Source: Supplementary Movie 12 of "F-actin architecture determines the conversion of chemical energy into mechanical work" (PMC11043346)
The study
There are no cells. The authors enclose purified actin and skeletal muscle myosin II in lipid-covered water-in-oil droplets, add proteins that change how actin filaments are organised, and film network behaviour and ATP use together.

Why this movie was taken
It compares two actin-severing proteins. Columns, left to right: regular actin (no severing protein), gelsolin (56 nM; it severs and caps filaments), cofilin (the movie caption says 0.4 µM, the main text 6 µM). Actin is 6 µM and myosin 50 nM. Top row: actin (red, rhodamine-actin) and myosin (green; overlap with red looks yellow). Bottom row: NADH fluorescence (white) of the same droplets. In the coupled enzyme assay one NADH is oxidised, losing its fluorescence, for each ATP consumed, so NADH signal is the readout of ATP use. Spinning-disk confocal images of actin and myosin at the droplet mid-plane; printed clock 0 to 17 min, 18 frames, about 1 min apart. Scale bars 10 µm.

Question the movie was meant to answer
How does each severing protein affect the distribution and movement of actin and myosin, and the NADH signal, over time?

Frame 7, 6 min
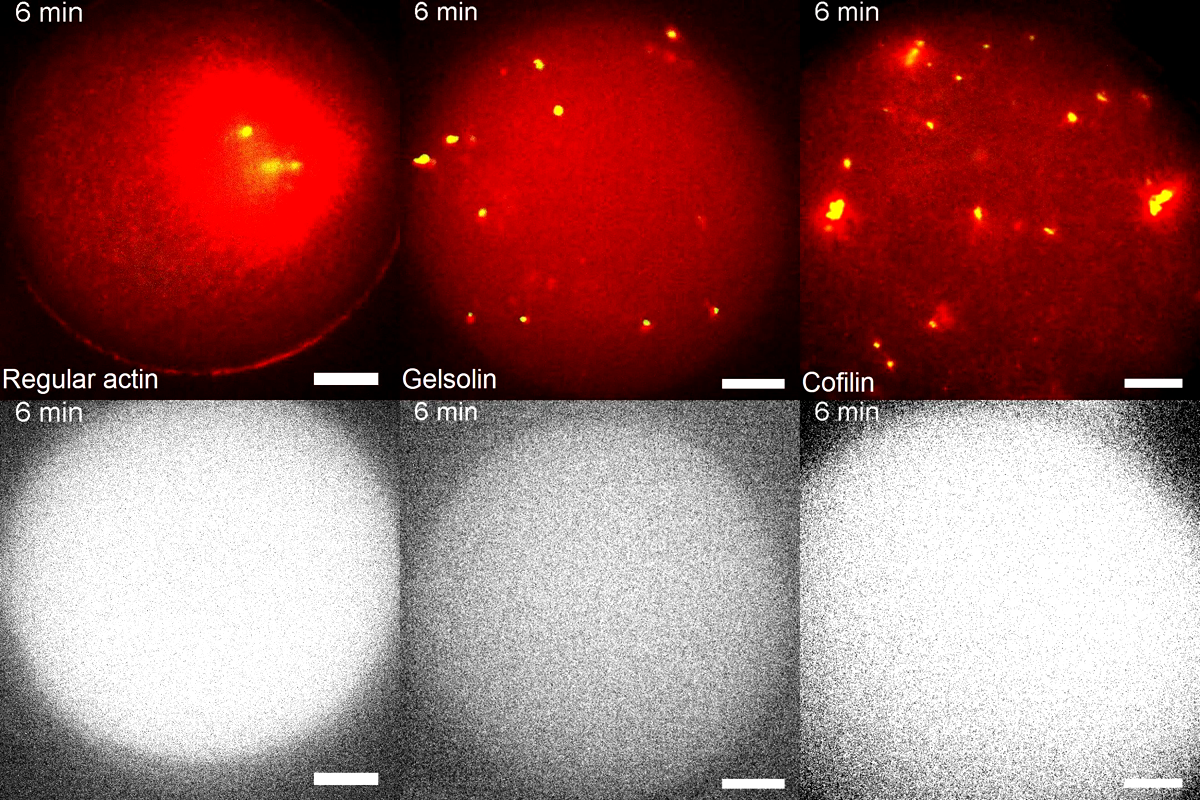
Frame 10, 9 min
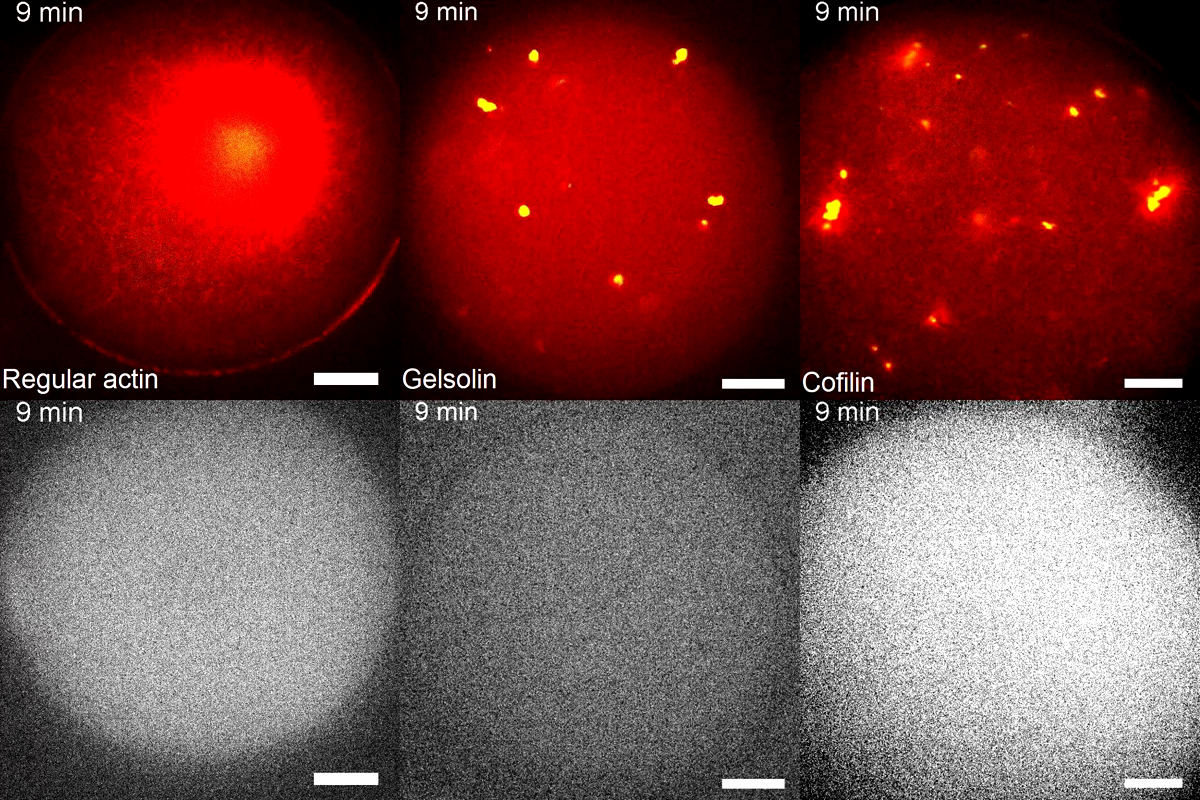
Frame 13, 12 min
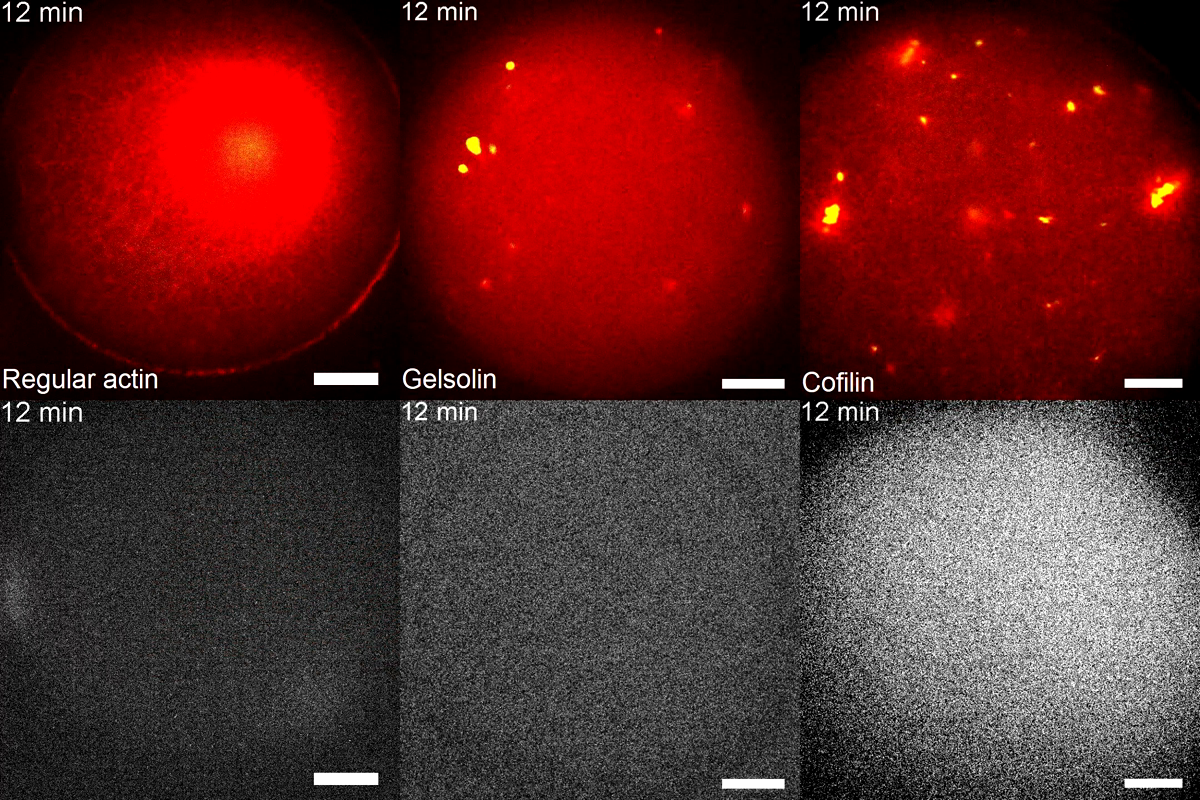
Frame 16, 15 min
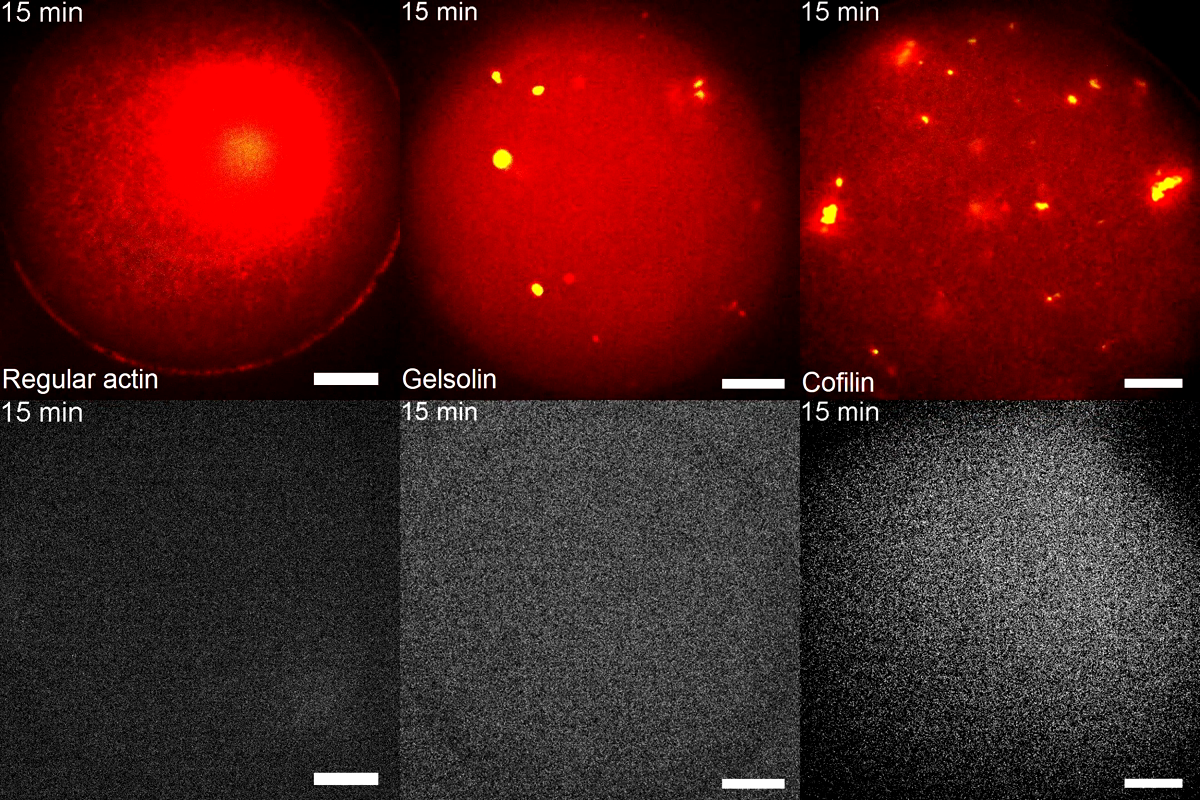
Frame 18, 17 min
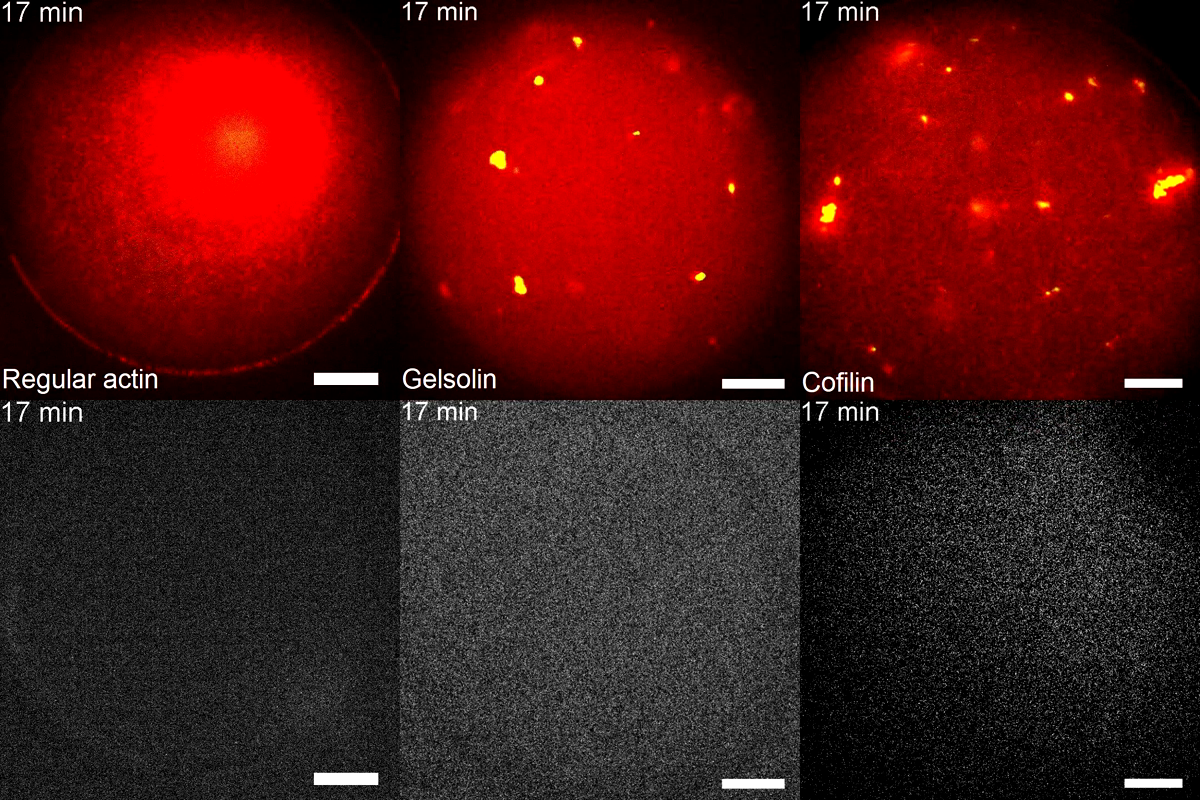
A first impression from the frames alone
The largest gelsolin focus seems to stay nearly in place, although my notes called the foci untethered. Seen: a large focus occupies almost the same zone in most frames from 10 to 17 min, within a few micrometres, and moves by only about 1 µm or less between 15, 16 and 17 min, while small foci change place each minute. The identity across all minutes is not certain because its shape varies. Established knowledge: a body about 3 µm wide in watery fluid would diffuse several micrometres in a minute. Inference: staying put would mean that it is held by residual network, sits in a gel-like medium that passes smaller foci, or is attached to something out of plane. This weakens the passive-drift reading in my summary, at least for large foci.

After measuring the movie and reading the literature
Large myosin clump lingers; tethering is not shown
In the one gelsolin droplet filmed, the biggest myosin clump stays within about 5 µm for eight minutes but still makes 4 µm jumps, so it is not held throughout; slow drift in a dextran-thickened buffer is the simplest account, though brief holding near the end is not excluded.

First, what could not be done: the claim needs fast three-dimensional tracking, beads in the same droplet and a second gelsolin droplet. None exists in the files, so the cause remains untested. All that follows concerns one body in one droplet.

The claim is that the largest myosin clump in the gelsolin droplet stays nearly in place from 10 to 17 min and is therefore held, because a 3 µm body in watery fluid should wander several micrometres a minute.

Lingering is seen. A body fills one small zone in 8 of 8 frames; equal zones elsewhere are filled in at most 6 of 8. From 15 to 17 min it moves 0.80 and 0.54 µm. But 3 of its 7 steps exceed 4 µm, and its identity between 12 and 15 min is doubtful, since several bodies share the zone and the in-plane area halves and then doubles.

Truly held foci look different. Two consecutive steps under 0.85 µm occur in 14 of 16 cofilin tracks and in 1 of 8 gelsolin tracks, which is this body. Foci in blebbistatin and 60 nM Arp2/3 droplets are also nearly still.

The watery premise fails: the buffer contains 50 mg/ml dextran and 175 mM sucrose. The steps fit a fluid about four times as viscous as water for a 1.7 µm radius, range 1.4 to 6.7, and at that value the overall spread is unremarkable (P = 0.24). How thick this buffer really is was not measured, and the dextran size is not stated.

Several measurements go against plain diffusion. At four times water, so many small steps are unlikely (P = 0.006), as are the last two (P = 0.004). Step sizes are more uneven than a single diffusion constant predicts in one test (P = 0.02) but not another (P = 0.15). Simulated droplets show such lingering in 0.3% at four times water, 7% at eight and 54% at twenty. The decline of movement with size is not significant. These values are post hoc and so overstate the case, but brief trapping, or mixing and merging of bodies, stays possible. Actin around the body is not exceptional, and ATP exhaustion is unlikely.

The paper says myosin freely diffuses with gelsolin; Supplementary Figs 11 and 12 and the review-file figure show what appears to be this droplet without tracking foci. Caging of myosin in denser actin networks is published (PMC9669029).

Conclusion: the observation is partly right; tethering is not supported; slow drift of a large aggregate in thickened buffer is the simplest account, at about 65%.

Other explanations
1) Intermittent or late holding by residual network or dextran-bundled actin (about 20%). For: the only 1 of 8 gelsolin chains with two consecutive sub-0.85 µm steps; uneven steps. Against: 3 of 7 steps over 4 µm, whereas 14 of 16 cofilin chains contain a still pair; actin in a ring around it is 208-210 against 190 +/- 16 at other angles, with 4 of 23 positions brighter, so mildly raised but not exceptional. 
2) Different bodies passing through, merging or changing plane as the sole cause (about 12%; a likely contributor). For: area halves then doubles, several bodies at 12-13 min, out-of-focus glow. Against: 8 of 8 frames filled in this zone only; 15-17 min looks like one body. 
3) Attachment to the interface out of plane (about 2%). No z data. Against: stated mid-plane imaging and PEG lipid against adhesion, 4 µm moves. 
4) ATP exhaustion locking motors (about 1%). Against: 5 mM ATP and NADH is only 0.5 mM; a reviewer also notes that NADH loss is not ATP loss. 
5) Frozen or repeated frames: rejected; other foci and the shape change each minute.

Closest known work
Nearest opened: PMC11043346 (source), which states free diffusion with gelsolin and trapping with cofilin but tracks no focus in what I read. Left as new: only that one large body lingers within 5 µm in one droplet. 
PMC9669029 (passages opened): tracks myosin thick filaments in branched and linear actin; reports caged sub-diffusion, non-Gaussian steps, partial uncaging by cofilin. Same kind of measure; differs in network-bound thick filaments, not large aggregates in gelsolin-severed droplets. 
PMC10403238 (passages opened): beads in actomyosin-microtubule composites cage and hop; differs in an intact network. 
PMC6251913 (passages opened): non-contractile actomyosin; no gelsolin passage returned. 
PMC11236970 (passages opened): same dextran-sucrose buffer, in liposomes. 
PMC7948409 (keyword search inside, no match): gelsolin with myosin motility assay. 
PMC2443286 (title and opening only): viscous additive slows Brownian motion in actin assays.

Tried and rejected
Droplet drift and repeated frames. Chance occupancy, by moving the zone to 144 positions. Local actin halo: not exceptional. Red haze centroid as a track: mixed bodies and a median background that contains the body, so not used. Size dependence: not significant. Fixed shape as evidence of attachment: overlap 0.64 and 0.57 lies below the cofilin median of 0.82 but inside its spread (10th percentile 0.48, n = 22), so it decides nothing. Search for a measured dextran viscosity: nothing usable.

